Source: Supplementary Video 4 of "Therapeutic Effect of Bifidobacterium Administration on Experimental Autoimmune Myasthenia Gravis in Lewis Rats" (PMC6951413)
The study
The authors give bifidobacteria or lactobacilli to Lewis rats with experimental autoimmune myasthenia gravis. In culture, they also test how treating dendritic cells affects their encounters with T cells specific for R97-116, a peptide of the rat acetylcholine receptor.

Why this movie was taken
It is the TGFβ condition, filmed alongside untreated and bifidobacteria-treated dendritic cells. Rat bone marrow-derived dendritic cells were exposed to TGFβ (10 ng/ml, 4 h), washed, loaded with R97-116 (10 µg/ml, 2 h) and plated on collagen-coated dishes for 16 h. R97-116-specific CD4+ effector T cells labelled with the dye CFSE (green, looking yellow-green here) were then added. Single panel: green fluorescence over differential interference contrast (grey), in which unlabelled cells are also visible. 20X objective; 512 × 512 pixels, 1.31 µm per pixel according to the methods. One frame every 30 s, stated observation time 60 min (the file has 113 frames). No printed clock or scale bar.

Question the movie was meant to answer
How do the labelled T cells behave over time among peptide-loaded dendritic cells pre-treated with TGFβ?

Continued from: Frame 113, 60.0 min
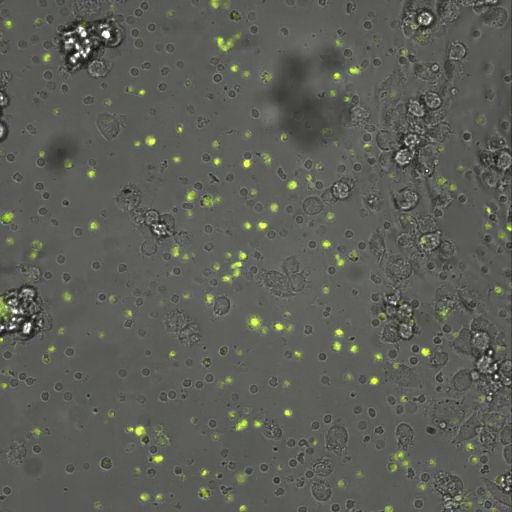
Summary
CD4 T cells must touch dendritic cells and sample peptide on MHC class II; recognition usually slows or stops them and builds a synapse. Here the T cells settled over the first 7.5 min, then shifted about 7 µm net in five minutes, without persistent direction. Shared drift at about 10–19 min added passive displacement; otherwise slow crawling and jiggling of weakly attached cells may both contribute. The probable dendritic cells did most of the searching: they extended lamellae and branched processes, withdrew them, rounded up and spread again. Encounters ended in two ways. Some T cells stayed bright and parted: one open-area pair touched from about 20.5 to 28 min, separated, and met again near 53 and 58 min. Others disappeared into large cells. One was visibly wrapped and enclosed at 2.7–5 min, and six more lost half or more of their CFSE signal over or within large cells, beginning at about 4, 6, 15, 19, 21 and 45 min. Through 60 min, labelled T cells remained scattered, without general arrest or gathering.

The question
The movie answers this partly. Among TGFβ-treated, peptide-loaded cells, most labelled T cells stayed dispersed and made brief or intermittent contacts; about one in twenty was engulfed or probably so. The scattered distribution at 0, 18.2, 31.1, 45.5 and 60 min shows no progressive clustering. Slowness is not evidence of recognition, because T cells away from large cells moved only slightly more. In the companion untreated and bifidobacteria movies, most T cells were more stationary, with median shifts of about 2 µm in five minutes, which would fit less stable attachment here. But each condition is one field, unlabelled cells here moved similarly, and cell density and adhesion to the dish may differ, so this is not proof of a TGFβ effect. The movie cannot show synapses or activation; it needs replicate fields, no-peptide controls and contact durations.

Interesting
First, large cells took up labelled T cells. One engulfment is clear; I am fairly confident of several others, because the signal faded only at the large cells and then moved with them through rounding and spreading, while free T cells stayed bright. Acid quenching, digestion or burial beneath membrane could explain the fading, and the T cells may have been dying. CFSE signal over large cells is also present in the companion movies, so it may not depend on TGFβ. Confocal stacks with membrane, lysosome and viability dyes, plus lineage markers to separate dendritic cells from macrophages, would settle this.

Second, dendritic-like cells repeatedly switched between rounded and spread forms within minutes, notably in the central cluster. This could be surface sampling or weak adhesion to collagen. The switching is clear; its function and any link to TGFβ are not. Actin imaging, myosin inhibition and untreated controls would test this.

Third, small groups of T cells persisted away from large cells, including one in the open area, although its members rearranged; about a fifth of T cells had a close neighbour throughout. LFA-1-mediated adhesion or shared sticking to collagen could explain this. I am moderately confident it is the same group; LFA-1 blockade, a different coating and single-cell tracking would discriminate.

